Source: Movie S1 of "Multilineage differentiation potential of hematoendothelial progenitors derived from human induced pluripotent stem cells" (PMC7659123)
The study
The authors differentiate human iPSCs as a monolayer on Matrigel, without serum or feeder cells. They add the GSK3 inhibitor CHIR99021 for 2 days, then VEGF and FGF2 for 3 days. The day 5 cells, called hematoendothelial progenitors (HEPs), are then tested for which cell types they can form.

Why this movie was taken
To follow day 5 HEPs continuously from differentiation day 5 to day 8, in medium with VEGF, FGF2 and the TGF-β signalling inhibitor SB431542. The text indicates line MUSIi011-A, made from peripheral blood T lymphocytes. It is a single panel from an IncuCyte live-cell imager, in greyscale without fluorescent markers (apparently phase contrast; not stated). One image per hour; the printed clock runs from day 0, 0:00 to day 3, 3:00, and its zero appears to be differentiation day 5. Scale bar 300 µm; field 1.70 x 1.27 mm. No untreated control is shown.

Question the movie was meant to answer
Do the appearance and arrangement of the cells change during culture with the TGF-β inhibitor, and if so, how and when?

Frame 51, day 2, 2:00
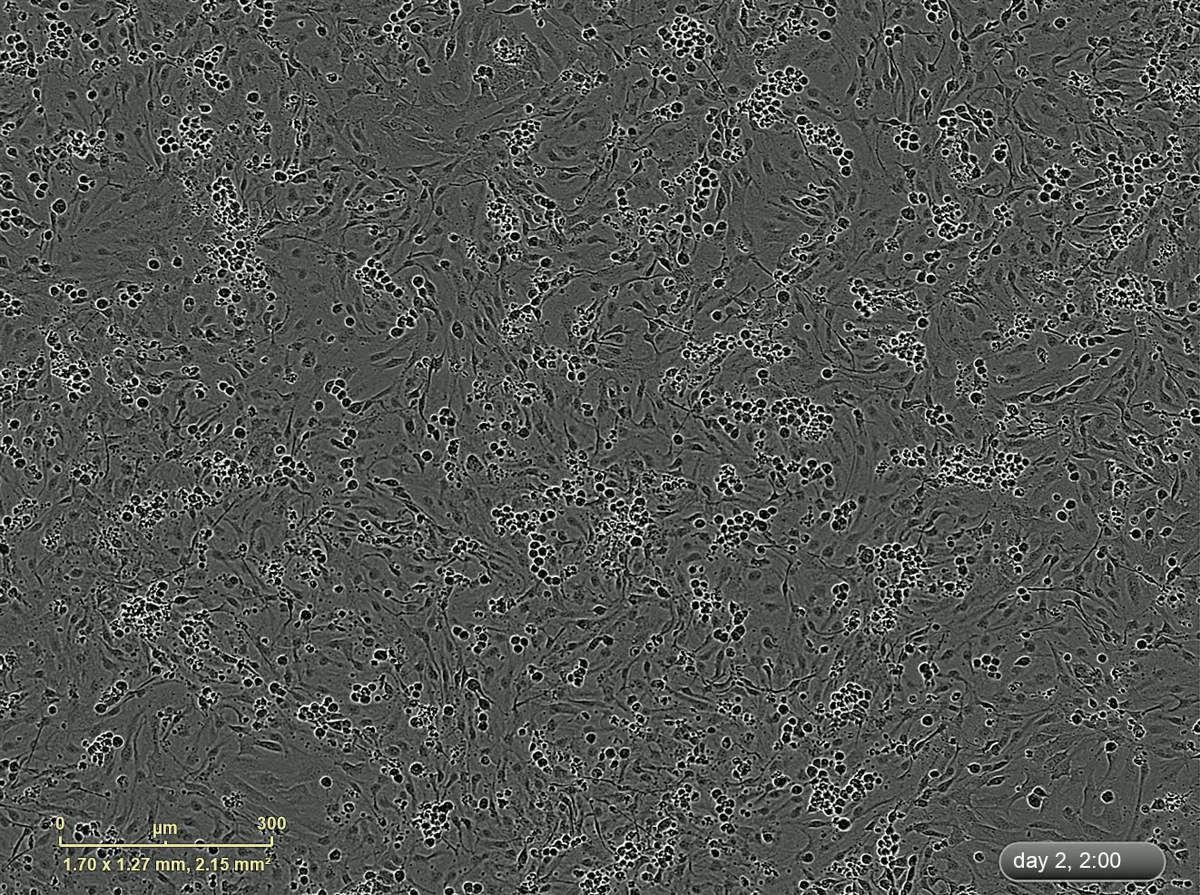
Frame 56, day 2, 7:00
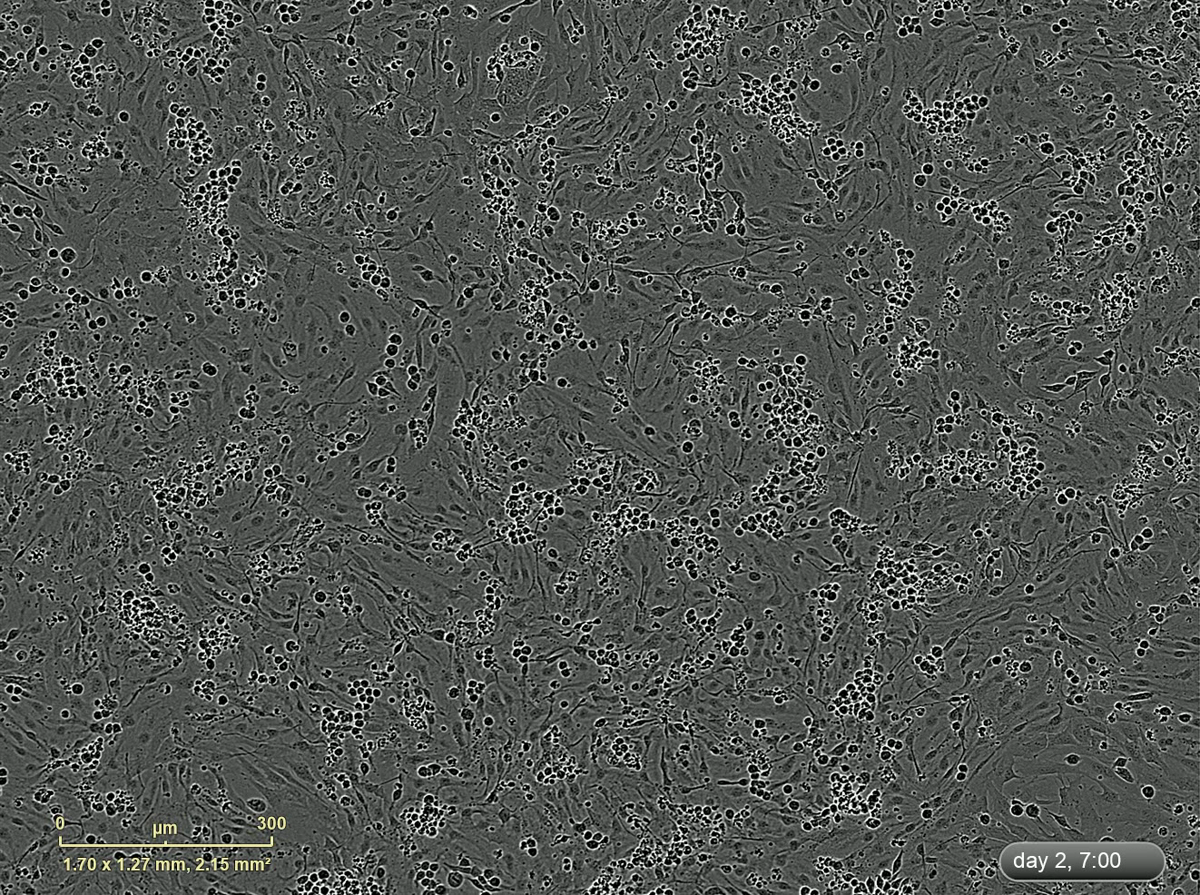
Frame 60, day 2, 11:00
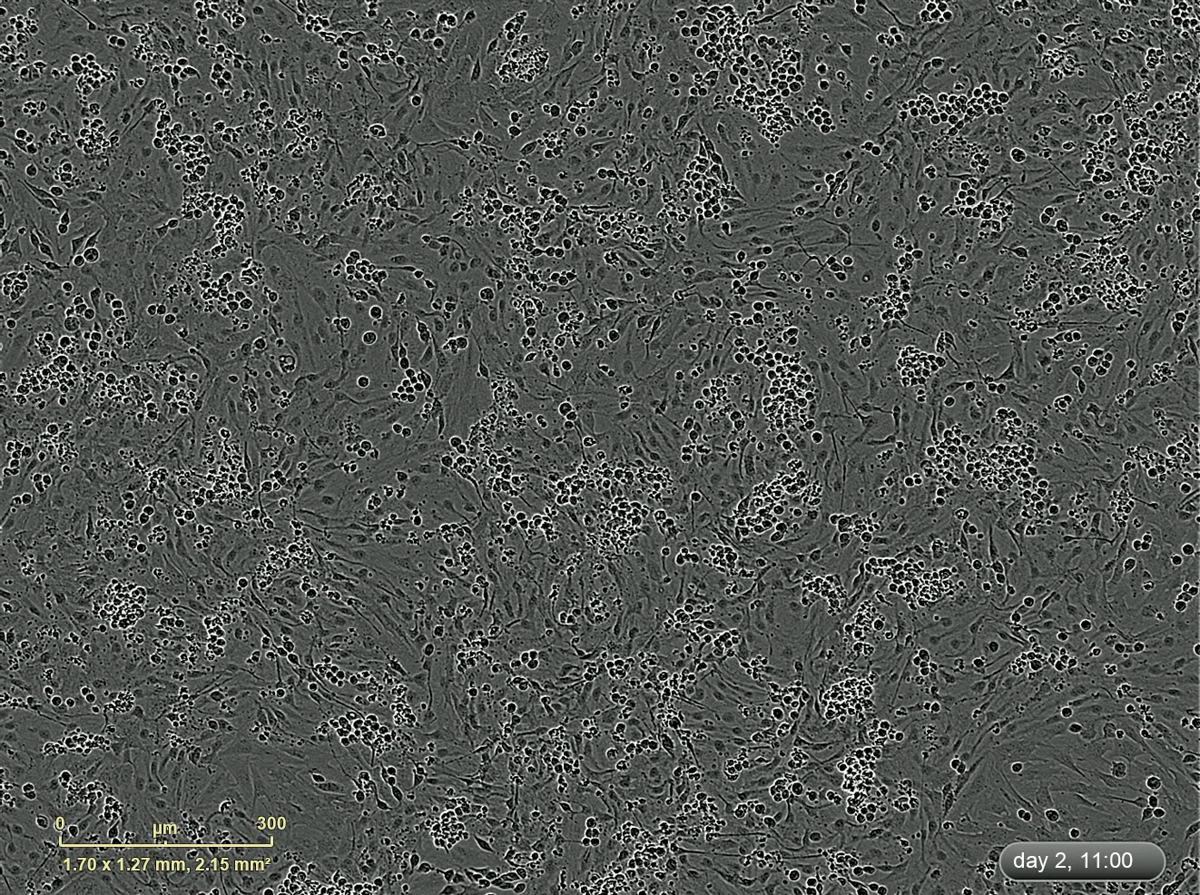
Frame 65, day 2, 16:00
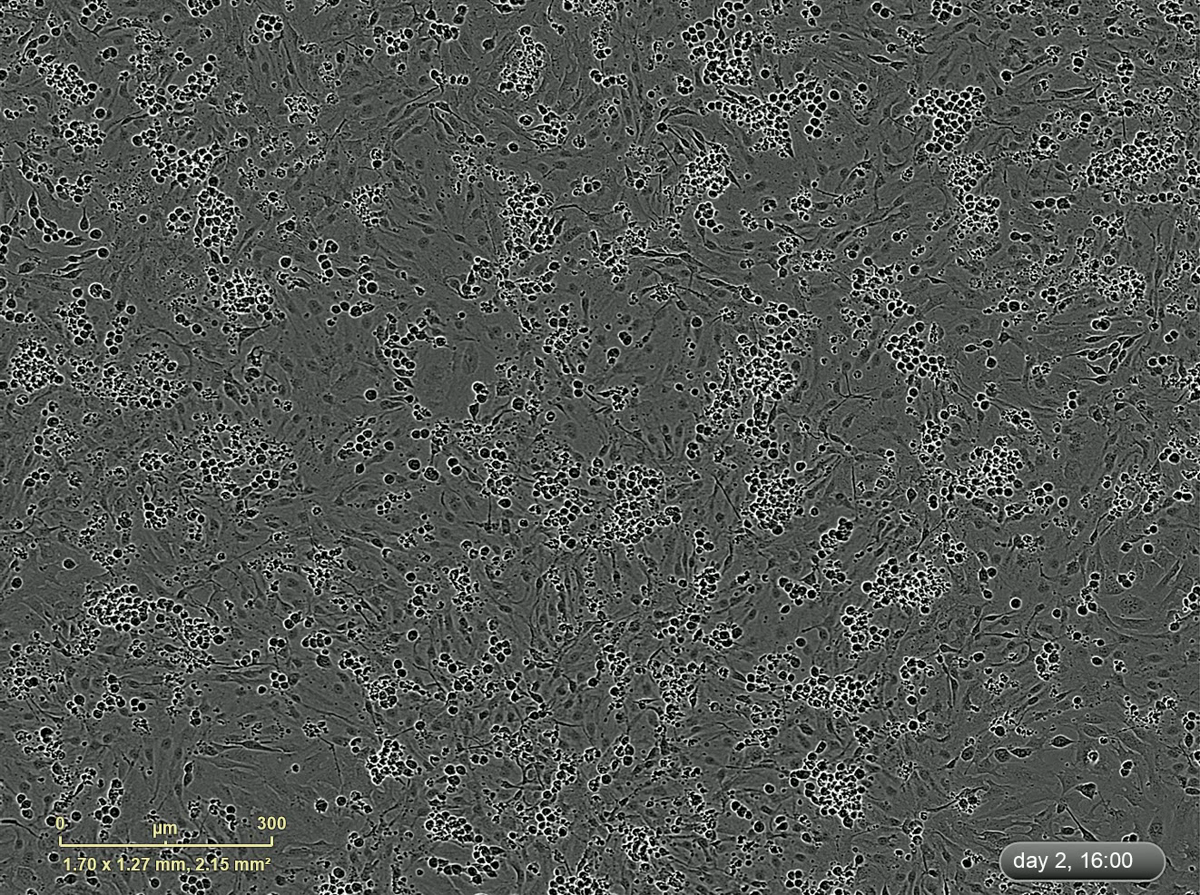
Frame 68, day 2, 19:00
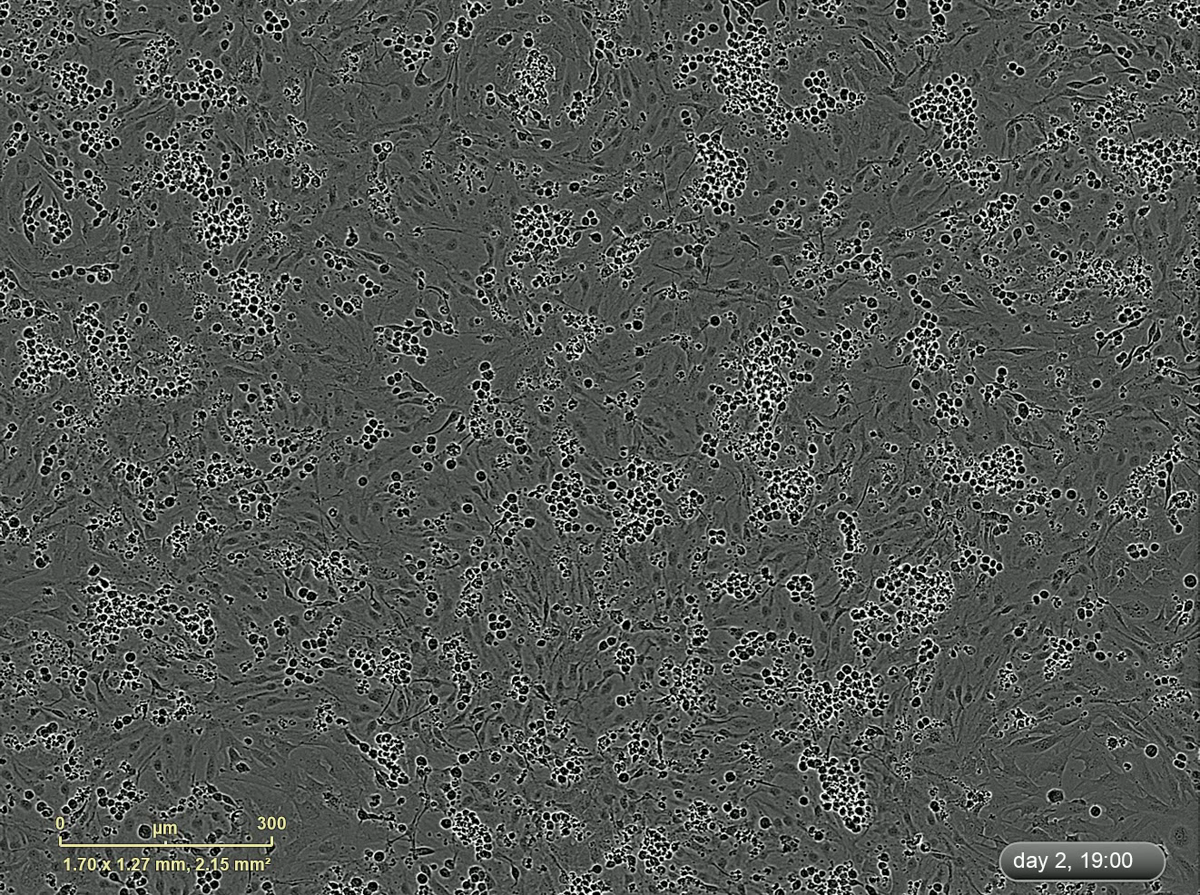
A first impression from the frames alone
A border strand of elongated cells becomes a chain, a wedge and then a compact round-cell cluster: a candidate local release site. Seen: around frames 51-54 bright elongated and round cells line up in a narrow strand on the edge of the flat island. By frame 58 the strand is a thicker column, by 60-61 a wedge with tapered cells at its narrow end, and by 63-67 a compact cluster of round cells. The flat cells beside it stay mostly uncovered. Known: haemogenic endothelium releases blood cells by rounding and detaching from neighbours. Inference: unlike the hourly regrouping elsewhere, this is a roughly ten-hour progression in one direction at a tissue border, so it is the best place in the field to look for local production of round cells. Gathering of passing round cells against the border remains a real alternative.

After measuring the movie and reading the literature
One blood-cell cluster stretches, then re-rounds
In a culture where human stem-cell-derived vessel-like cells turn into blood-like cells, the one cluster that seemed to arise from a strand of spindle cells was preceded at the same spot by a group of round cells for at least 17 hours, so the strand is more likely a brief stretching of that group than its birthplace.

The culture makes blood-like cells from endothelial-like cells, so a strand of spindle cells that becomes a round-cell cluster would be an attractive place for local blood-cell release. The deciding test, back-tracking each cell, cannot be done: in one hour round cells move about a cell spacing or more. There is no marker, untreated control or second movie, so this is one event.

The strand, wedge and compact cluster are real: a narrow column at frame 54, a wedge with tapered tip cells at 59-61, about 38 packed round cells at 63. Aspect ratio falls from 4.0 to 1.6 while area rises from about 3400 to 6300 um2. Camera shift is not the cause.

Starting at frame 50 misleads. A compact group of round cells is already beside the same flat patch in 18 of 18 hourly frames, 31-48, with about 15 cells at frame 47. It lengthens at 49, is compact at 52, is a strand at 54, breaks up at 55-56, lengthens at 58, then compacts. The progression is not one-directional, and the strand is unlikely to be the origin.

Where the additional cells came from is untested. Area jumps from about 2000 to 5400 um2 around frames 52-55, as tapered cells appear above it and small round groups join. Bright-cell area in the box grew 1.49-fold against 1.42-fold for the field, so it is not an unusually productive site. In the reader's favour, it is unusually persistent, at the 99th percentile of boxes, and the cluster itself outgrows the field. Local rounding of some spindles stays possible.

Does this hold for other clusters? Only 2 of 9 compact clusters at frame 63 could be followed back to frame 45, against 0 of 9 in each randomised control; both changed shape. Seven were lost, so long-lived clusters are not shown to be the rule. Three other candidate sites were not spindle strands.

The paper says round cells emerged within 12 h and clusters formed by 24 h, citing this movie; Figure 3 shows the endpoint. Figure 1, S2 and S4 add nothing on single clusters. Rounding and release is known; SB431542 raises round-cell numbers in mouse cultures; cluster build-up by proliferation or recruitment has been discussed in the aorta. What is left is one cluster's history and a caution: a snapshot of spindles beside round cells need not show where those cells were born.

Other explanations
1. Local production: border spindles round in place and release the cluster (first reader). About 17% as the main source, higher as a minor contribution. For: tapered, bright, partly rounded cells at f51-54 and f59-61; such rounding is the known route; the cluster grows faster than the field's bright area. Against: about 15 round cells already there at f47, 7 h before the strand; box gain is ordinary.
2. Passing round cells pile up at the border. About 13% as the main source. For: small round groups beside it at f50-52 are gone or included later; most clusters cannot be followed for long, so cells do regroup. Against: a round core stayed at this place for at least 17 h before the event.
3. Growth by division alone: unlikely, since area jumps about 2.5-fold between about f52 and f55.
4. Stage shift, focus or splice: excluded as the cause.
5. Spindles still lying under the cluster: not testable without a marker.

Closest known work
Nearest: PMC7659123, the source (opened): same movie, round cells emerge and form clusters by 24 h. Left as new: only the hour-by-hour history of one cluster, with the strand as a middle stage.
PMC4759586 (opened): mouse ES-derived cells with SB431542, IncuCyte every 15 min, flat-to-round change and more round cells; the passages read give counts, not cluster histories.
PMC5477512 (opened): live imaging of human PSC-derived haemogenic colonies; CD45+ budding 4.5-fold higher in centres than edges of large colonies. Patterned colonies, so only loosely comparable with this border.
PMC5469869 (opened): mouse intra-aortic clusters; budding then build-up by proliferation thought reasonable, recruitment also considered; not this kind of culture.
PMC6490701 (opened): review; rounding and release known; how live images relate to cluster formation called unknown.
PMC6234921 (opened) and PMC5356295 (opened): related human cultures; nothing on this in the passages read. The search covered titles and abstracts only.

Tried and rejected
Single-round-cell counting by ring template: undercounts packed cells. Hour-to-hour cell linking: unreliable. Thresholds 45-50 for following the cluster: merged or jumped, and their 6.5-7.9 h doubling times were discarded; the run at 70 failed. '5 of 16 compact clusters with an earlier strand nearby': not taken as repeats, since one is two touching round clusters and two others looked at are not spindle strands. The number of compact clusters at f63 depends on outline closing and margins (16 in a check). Identity before f31: a 5-8 cell group is nearby at f24-30 but moves too much. The wider idea that clusters here are generally long-lived: 7 of 9 could not be followed, dropped.

